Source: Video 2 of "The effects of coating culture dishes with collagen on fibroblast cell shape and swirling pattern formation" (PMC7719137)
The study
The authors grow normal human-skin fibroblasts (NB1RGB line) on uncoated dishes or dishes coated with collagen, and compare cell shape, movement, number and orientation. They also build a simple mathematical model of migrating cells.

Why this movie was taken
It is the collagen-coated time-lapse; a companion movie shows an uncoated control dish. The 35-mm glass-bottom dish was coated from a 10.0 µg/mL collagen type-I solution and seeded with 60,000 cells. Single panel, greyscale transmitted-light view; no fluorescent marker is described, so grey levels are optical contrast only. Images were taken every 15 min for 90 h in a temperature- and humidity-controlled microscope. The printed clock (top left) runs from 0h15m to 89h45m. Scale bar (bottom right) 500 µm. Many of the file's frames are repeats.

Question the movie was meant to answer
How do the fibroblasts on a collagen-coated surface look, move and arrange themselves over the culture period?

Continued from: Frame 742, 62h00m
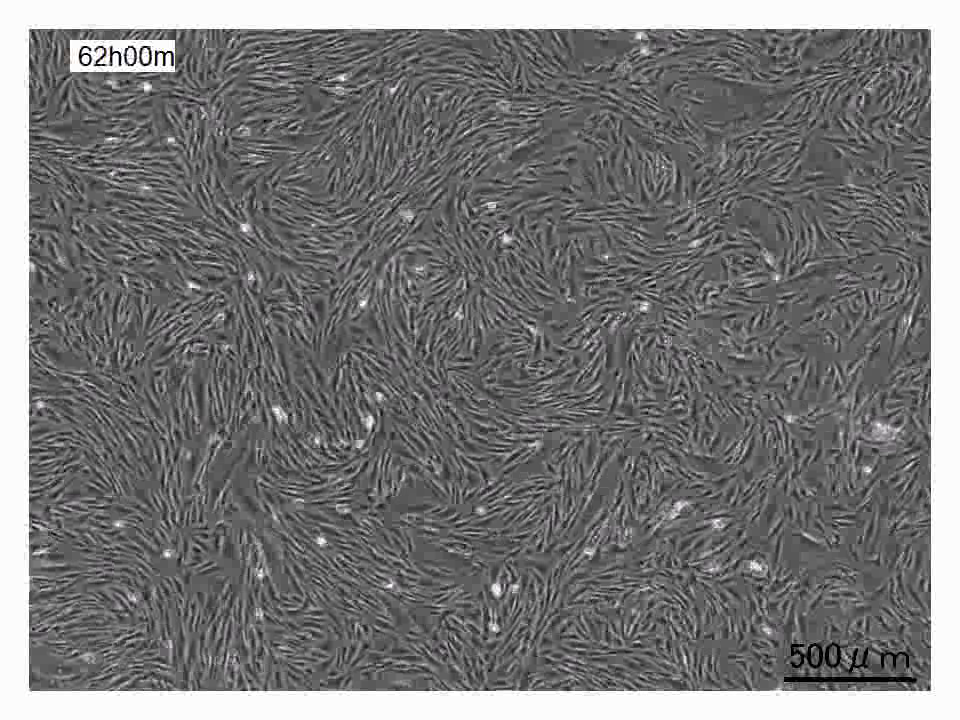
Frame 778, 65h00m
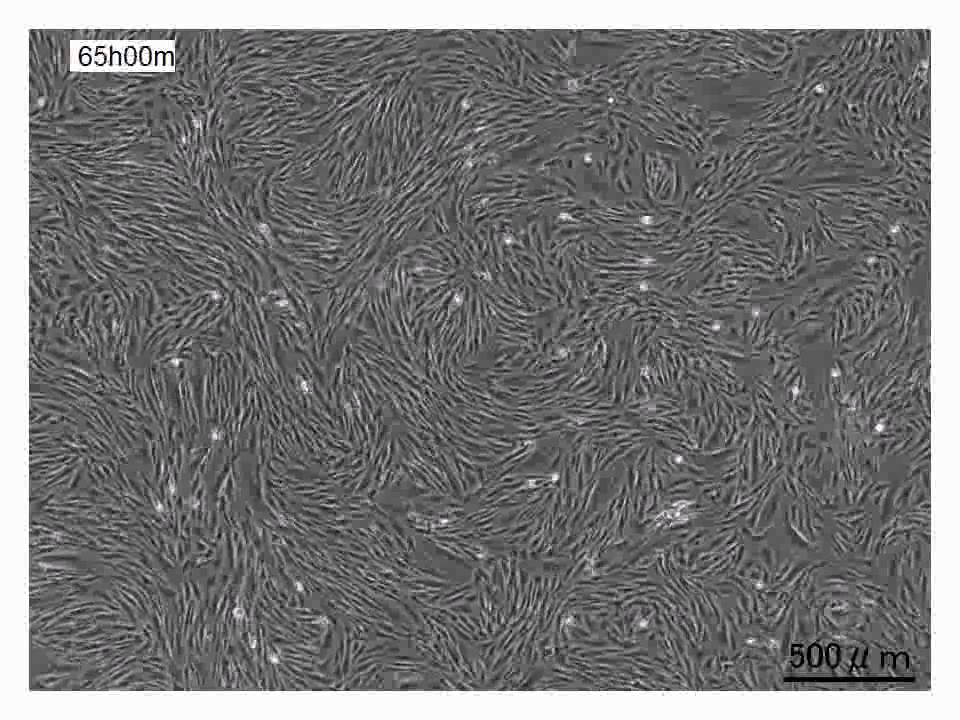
The fibroblasts are straightening and joining streams inside a framework that otherwise holds. Within the lower steep stream, short cells that pointed in mixed directions give way by about 64h30m to steep spindles continuous with those above, probably because aligned flanks leave the misfits few other directions. The neighbouring U-shaped curve loosens, its upturned limb blending into the diagonal stream above. Sharply bent groups thus seem to relax when their neighbours allow it, whereas the star-like junction and central whorl stay put.

Crowding reduces free space but has not removed it. The slender gap in the steep stream roughly halves between 63 h and 65 h as thin cells cross it, while another gap below the U-shaped curve is at its widest near 63 h and then narrows. Cells probably open holes in one place as they draw together along streams in another.

Beyond the whorl, spindles now form a flatter band, but the large upper gap on the sparse side persists. About forty bright round cells still appear at changing places, so division probably continues.

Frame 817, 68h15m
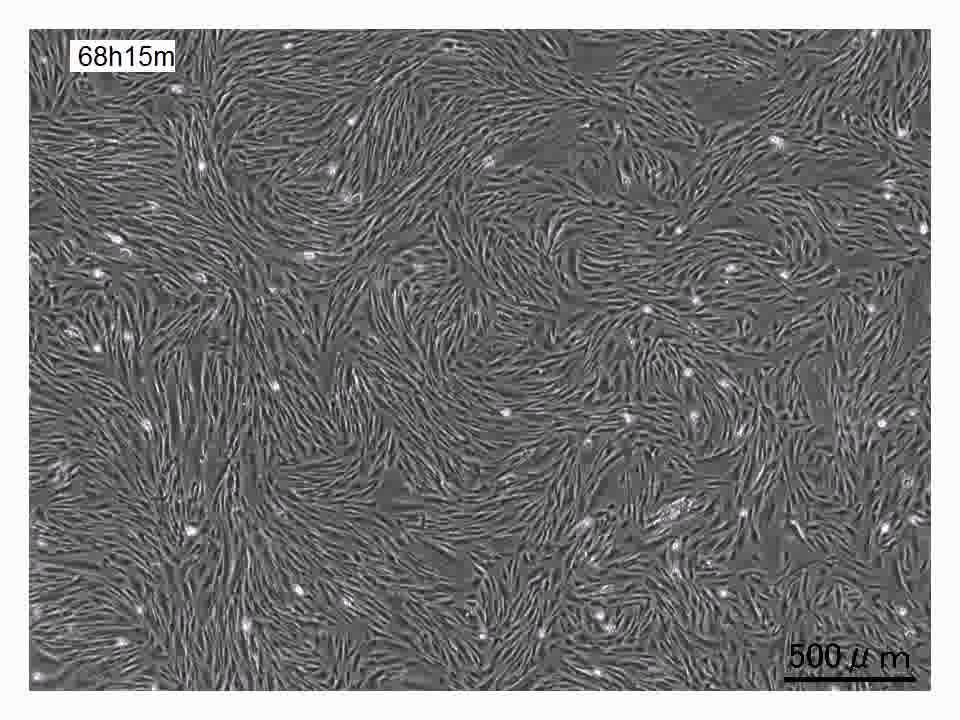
The fibroblasts are tightening the packing of their streams while still redrawing the border with the formerly sparse side. In the lower steep stream, spindles close in on the slender gap, which is much less distinct by 68h15m, probably as neighbours slide along it and add flank contacts. The gap below the U-shaped curve stays open, with other small openings nearby, so the filling is local.

The U-shaped bend is again distinct by about 66h30m, where a flat stream turns up into the diagonal one, so my last note was wrong to treat its loosening as lasting relaxation. Bends between fixed streams seem to fluctuate instead.

At the central whorl, the left-hand arcs hold, but the fanned cells inside give way to a diagonal stream. To its right, spindles form a new arch from about 67h15m, feeding into the flat band. The whorl is thus less fixed than the star-like junction, which persists. The large upper gap stays open, and about fifty scattered round cells suggest that division continues.

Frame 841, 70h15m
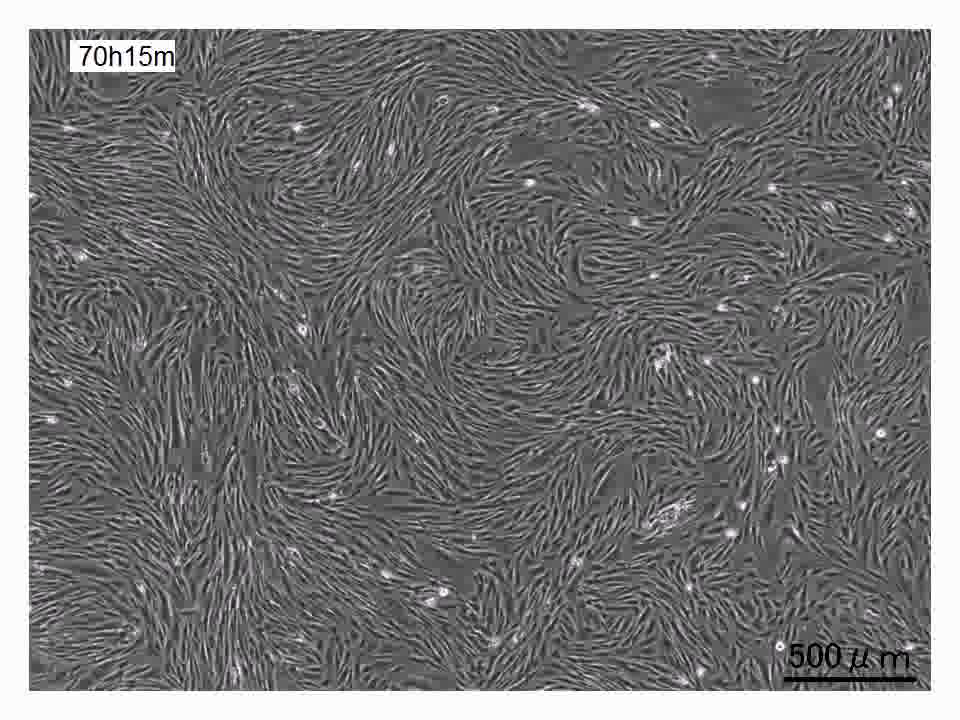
The fibroblasts are making small adjustments at the edges of their larger streams, where directions conflict and cells have most freedom to turn. Just left of the star-like junction, steep, fanned spindles bend into a compact arch from about 69h15m, while the diagonal stream above and the steep stream below barely change. Crowded flanks probably fix those streams, leaving cells between them to absorb the mismatch by curving.

The U-shaped bend sharpens as its neighbours pack closer, and the small gap beside it is largely filled. Right of the whorl, the new arch tightens into a hairpin, with a more continuous flat band beneath. The large upper gap persists, so filling remains uneven.

Above the junction, one bright round cell stays in place from about 69h00m to 69h30m and is gone by 70h00m, which fits mitotic rounding and respreading, though detachment would look similar. Beside the junction, a large bright body at 69h15m becomes two bright spots by 69h30m; this could be a division or a loose body breaking up.

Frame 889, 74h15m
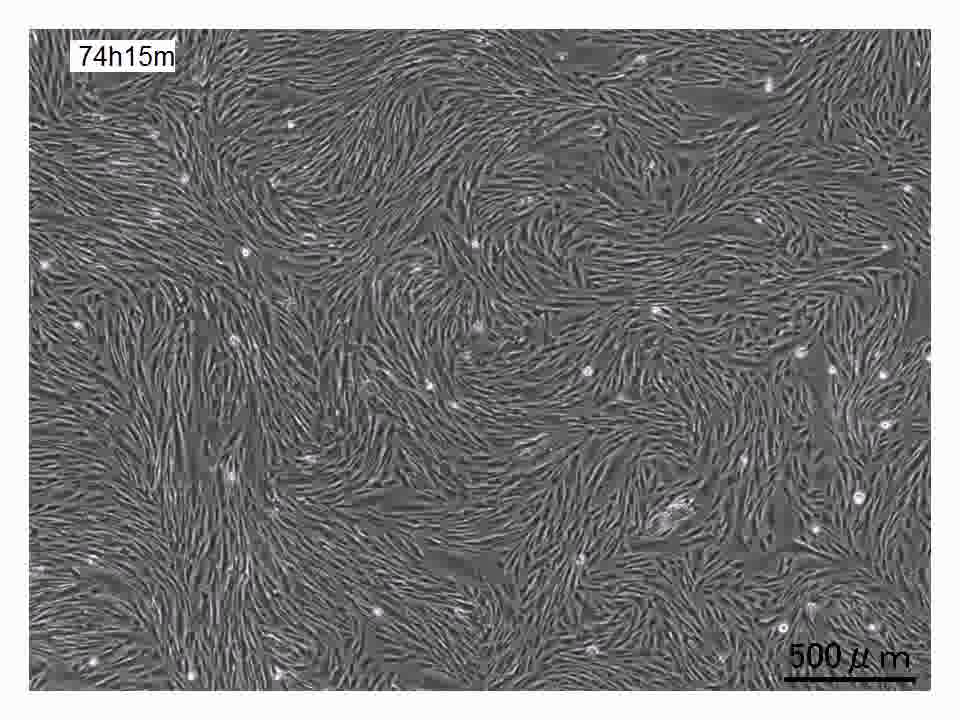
The fibroblasts are relaxing tight bends where neighbouring streams give them a compatible direction. The compact arch left of the star-like junction shrinks through about 71h30m. From 72h15m its cells stand increasingly steep, and by 74h15m they form a broad set of parallel spindles continuous with the steep stream below. Flank contact with that stream probably recruited them. My last note made the arch sound like a settled way to absorb mismatch, but it was transient. The conflict remains at the sharp boundary with the diagonal stream above.

Right of the whorl, the hairpin opens into a wide, nearly flat stream, with arcs left on its inner side. The U-shaped bend persists, and small gaps remain beneath it. Spindles now cross and flatten the large upper gap, which is partly closed.

One ring-like round cell right of the junction stays in place from 70h15m to 72h00m, then turns into a bright crescent that slips along the stream until about 73h00m. A second body lies beside it only at about 71h30m to 71h45m. This is long for ordinary mitosis, which takes about an hour in other human cells (PMC3180452), and no respread pair is seen, so a dying or poorly attached cell is more likely than a division.

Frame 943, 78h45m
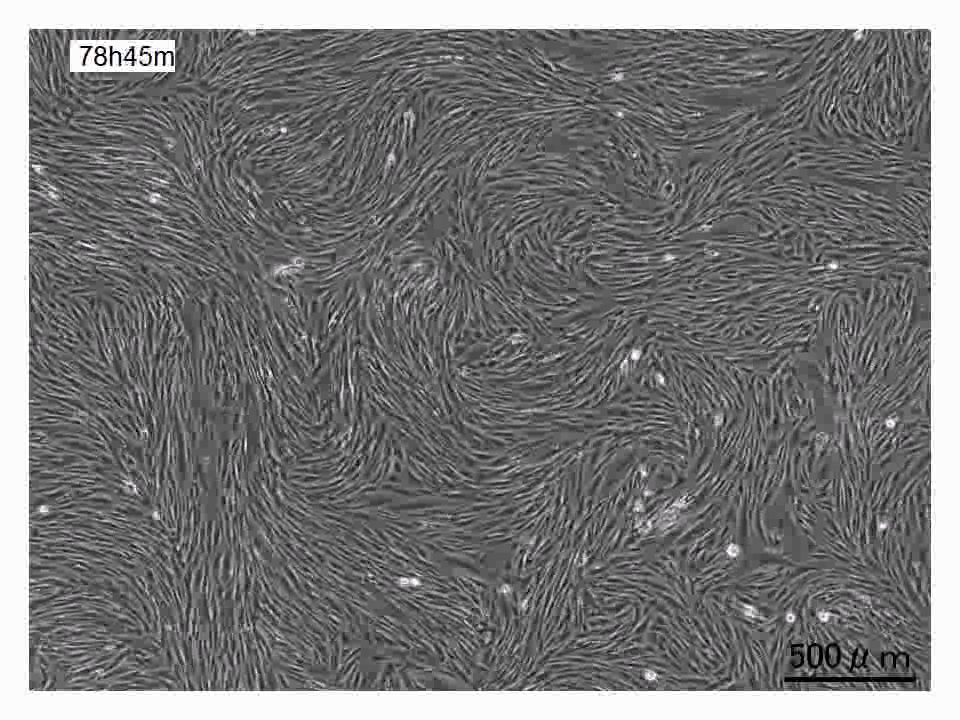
The fibroblasts are refining a nearly continuous layer: local misfits are absorbed into neighbouring streams while the large framework holds. On the formerly sparse side, short cells below the flat band give way to a more uniform steep stream. To its left, flat spindles increasingly curve down into it around a textured clump that stays fixed, probably an attached aggregate. Farther up, a small swirl flattens into the wide stream running to the right. Contact with longer, aligned flanks probably drives both changes.

The large upper gap is now mostly crossed by spindles, and flat cells fill a gap below the U-shaped bend. Slender openings beside the steep right-hand stream persist, so crowding is still uneven. The left-hand boundary between diagonal and steep streams remains sharp, and cells still arc around the whorl region.

Bright round cells fall from nearly fifty at about 75 h to fewer than thirty by 78h45m, fewer than at any time since the second pulse of division began to build at about 33 h. A touching pair suggests some cells still divide, but the fall is larger than the earlier fluctuations and may mark the start of slower proliferation in the crowded layer.

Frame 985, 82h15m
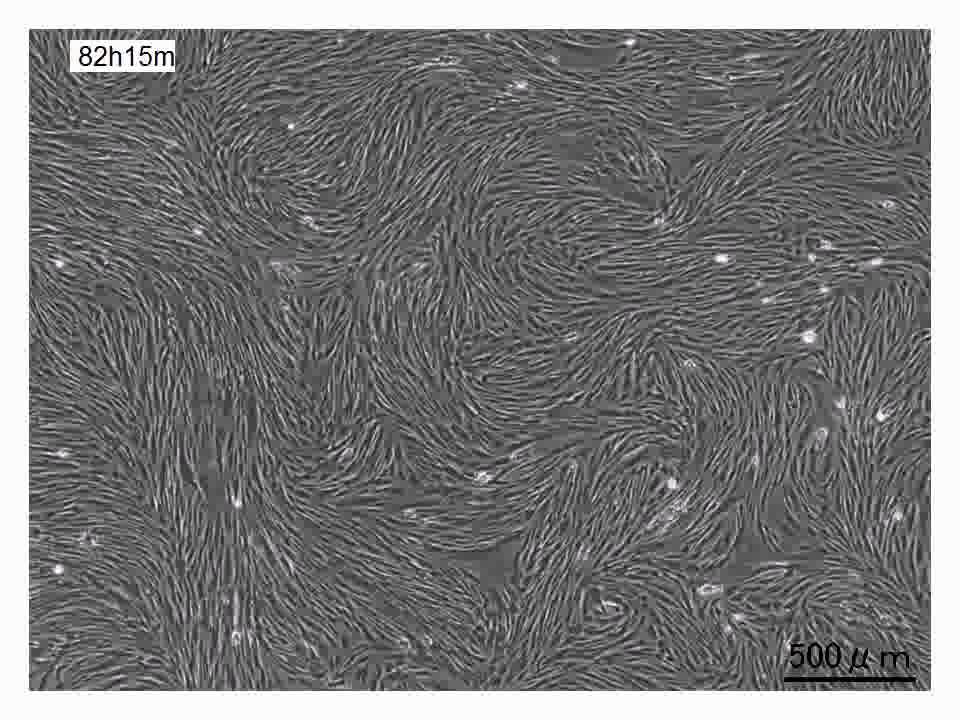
The fibroblasts are smoothing local bends into longer streams, while the mismatches left over become sharper. Around the former whorl, arcs that were interrupted now nest as U-shaped curves feeding the wide flat stream. Below it, cells from about 80h00m splay from a tent-like apex that persists: one flank runs toward the left, the other turns down into the steep stream. Contact alignment probably combs cells along each stream but cannot remove the point where three directions meet.

On the left, the diagonal stream now seems to curve into the steep one, so the boundary I called sharp is softening, although the star-like junction beside it is still in place. Gaps remain at junctions below the flat band, one clearer and triangular by 82h15m, probably because diverging streams pull away from such corners.

Near the bottom right, one ring-like round cell stays put from 78h45m to at least 81h00m, looks irregular by 81h30m, then disappears. It had already been rounded near that spot since about 70 h. Eleven hours is far too long for an ordinary mitosis, so it was more likely dying, arrested or only weakly attached; staying in place alone does not show division.

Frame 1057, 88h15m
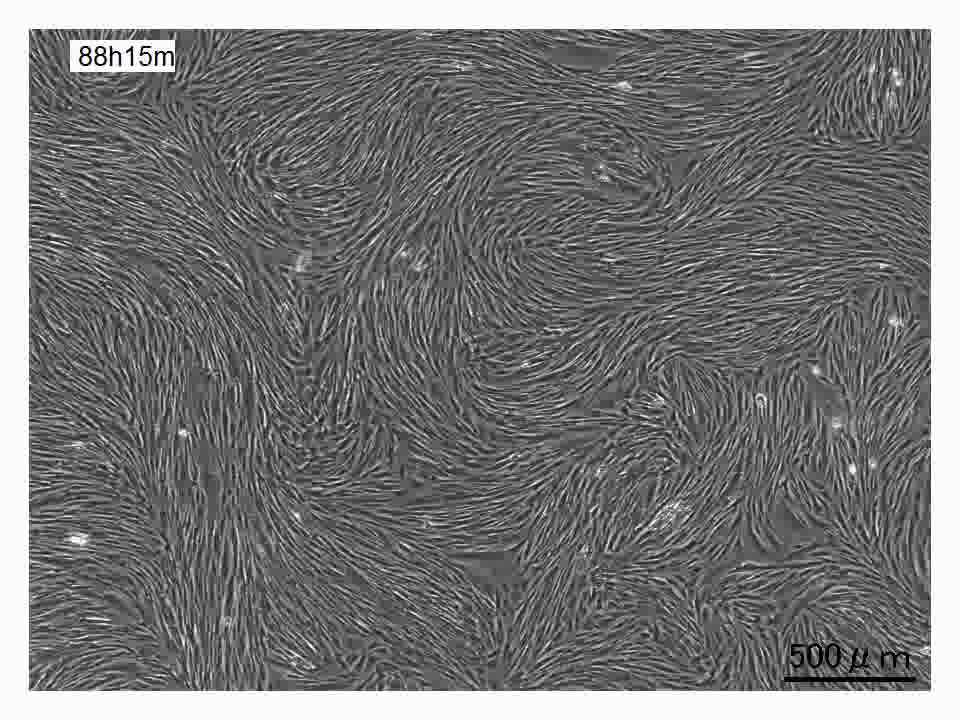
The fibroblasts now mostly hold their arrangement, and division is probably slowing. Bright round cells number about twenty-five at 82h15m and only around a dozen from about 85 h onward, extending the fall that began near 76 h. Crowding and used medium could both hold cells out of the cycle, as in other dense fibroblast cultures, although fewer loose or dying cells would give the same drop. One bright body near the lower left stays put from about 84h15m, too long for ordinary mitosis.

Cells still slide and turn locally. Below the flat band, spindles that hooked over at the right edge of the steep stream straighten into it by about 86h15m. Near the bottom, a small whorl dissolves into fanned cells. The nested U-shaped curves and tent-like apex persist, probably locked by opposing flanks.

At the foot of the steep stream, a gap that was already open narrows but stays open as cells splay around it; the triangular gap to its left also remains. Alignment therefore improves within streams without sealing their junctions or uniting their directions.

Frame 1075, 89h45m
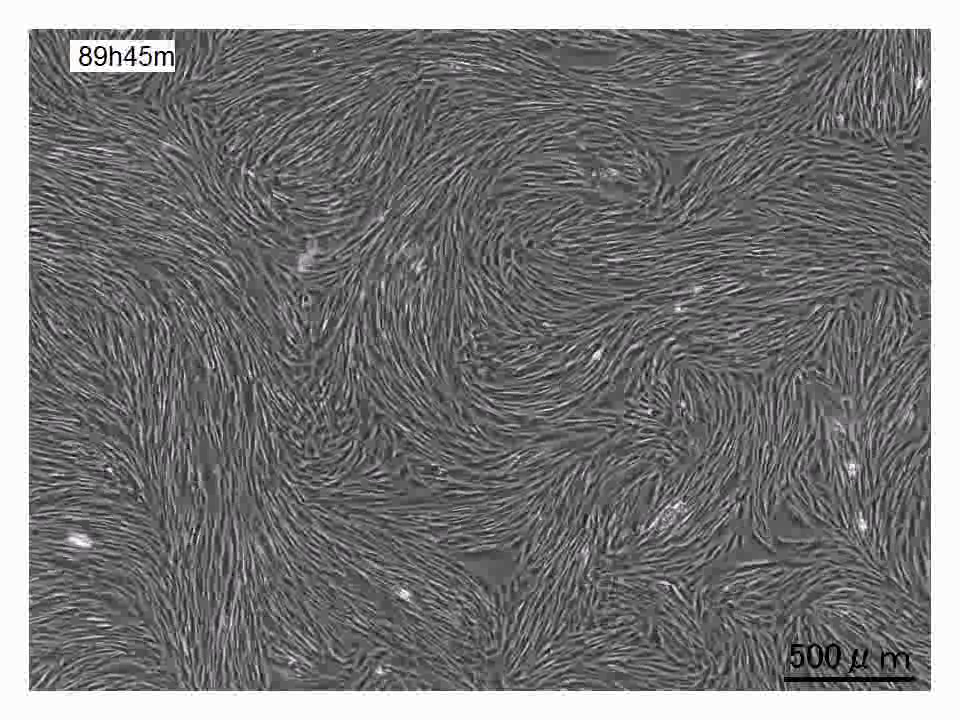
The fibroblasts end the movie as a crowded, nearly continuous layer that adjusts mainly at its edges. The nested U-shaped curves, tent-like apex and left-hand steep stream barely change over these 90 minutes, probably because packed flanks let cells slide along a stream more easily than turn across it. Where streams diverge there is still room: at the foot of the right-hand steep stream, spindles hook around the gap and partly cross it by 89h15m, but it stays open, as does the triangular gap to its left.

Bright round cells remain few, roughly a dozen, which is compatible with slower division. One in the right-hand stream stays put throughout, while a companion beside it disappears by 88h45m; division, death or detachment could explain either.

The culture has thus gone from scattered spindles to long, locally aligned streams without one shared direction. Contact fits this ordering, but separating its role from collagen's needs the uncoated control.

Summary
Fibroblasts crawl, divide and turn when they meet neighbours. In other work, integrins grip collagen while actin and myosin drive movement; the movie shows only the resulting behaviour.

At 0h15m, the cells are sparse spindles and three-pointed forms with little shared direction. By 11h30m they have moved almost everywhere, at roughly 20 µm per hour, forming small parallel sets with no clear rise in number. Bright round cells appear from about 17 h, peak near 21 h, dip at 26–29 h, and stay at about thirty to fifty from 34 h to 76 h. In the sparse culture some can be followed through division, as one cell rounds and two daughters crawl apart (23h15m–24h00m). A few stay round for hours and are probably dying or loose.

Density rises, reaching about twice the starting value by the mid-forties, and by 42–47 h short streams merge while whorls form and dissolve. From about 52 h, cells increasingly fill the sparse side. Large streams then mostly hold while their edges are redrawn; a star-like junction stays in place from about 51 h to the end. By 89h45m, slender cells form a nearly continuous layer of long, curved streams with several directions and a few gaps. Round cells fall from about 76 h to around a dozen after 85 h, so division has probably slowed.

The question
On this dish, taken to be collagen-coated, fibroblasts start as scattered spindles (0h15m), move and multiply, and align with neighbours into patches (42h15m), then into streams many cell lengths long (58h15m, 74h15m). They end crowded and locally parallel, without one common direction (89h45m).

The movie answers clearly for appearance and arrangement, and for movement while the cells are sparse: followed cells go about 30–50 µm net in four hours. In the packed layer single cells are harder to follow, and cell number is only an estimate. The uncoated companion dish also ends in curved streams without one direction, so collagen is not needed for the ordering itself. On the coated dish far fewer cells are still round in the first frame, the layer is denser in mid-culture, and comparable local alignment comes about six hours earlier. Higher density alone could explain that, and with one dish each, replicates are needed to credit collagen.

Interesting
Gaps persist where streams diverge, even in the crowded layer (74h15m, 89h45m). Cells may pull apart at orientation defects, or simply rarely turn into such corners. The association is moderately certain, the cause uncertain. Mapping orientation, velocity and traction, with and without mild myosin inhibition, would test this.

Orientation mismatches thin out but do not vanish: about seventy-five can be mapped at 52 h and about twenty-five at the end. Early whorls lasted hours, whereas the star-like junction held for nearly 40 h. Density or defect type may set stability. I am fairly sure of the difference, less of its cause. Tracking defects across seeding densities, with division blocked in some dishes, would separate these factors.

Bright round cells fall from nearly fifty at about 75 h to about twenty-five at 80 h and a dozen by 85 h. Crowding or exhausted medium could stop cycling, or loose cells could have cleared. I am confident in the fall, but less so in its meaning. A live cell-cycle reporter plus a death dye, with medium renewed in half the dishes, would distinguish these.

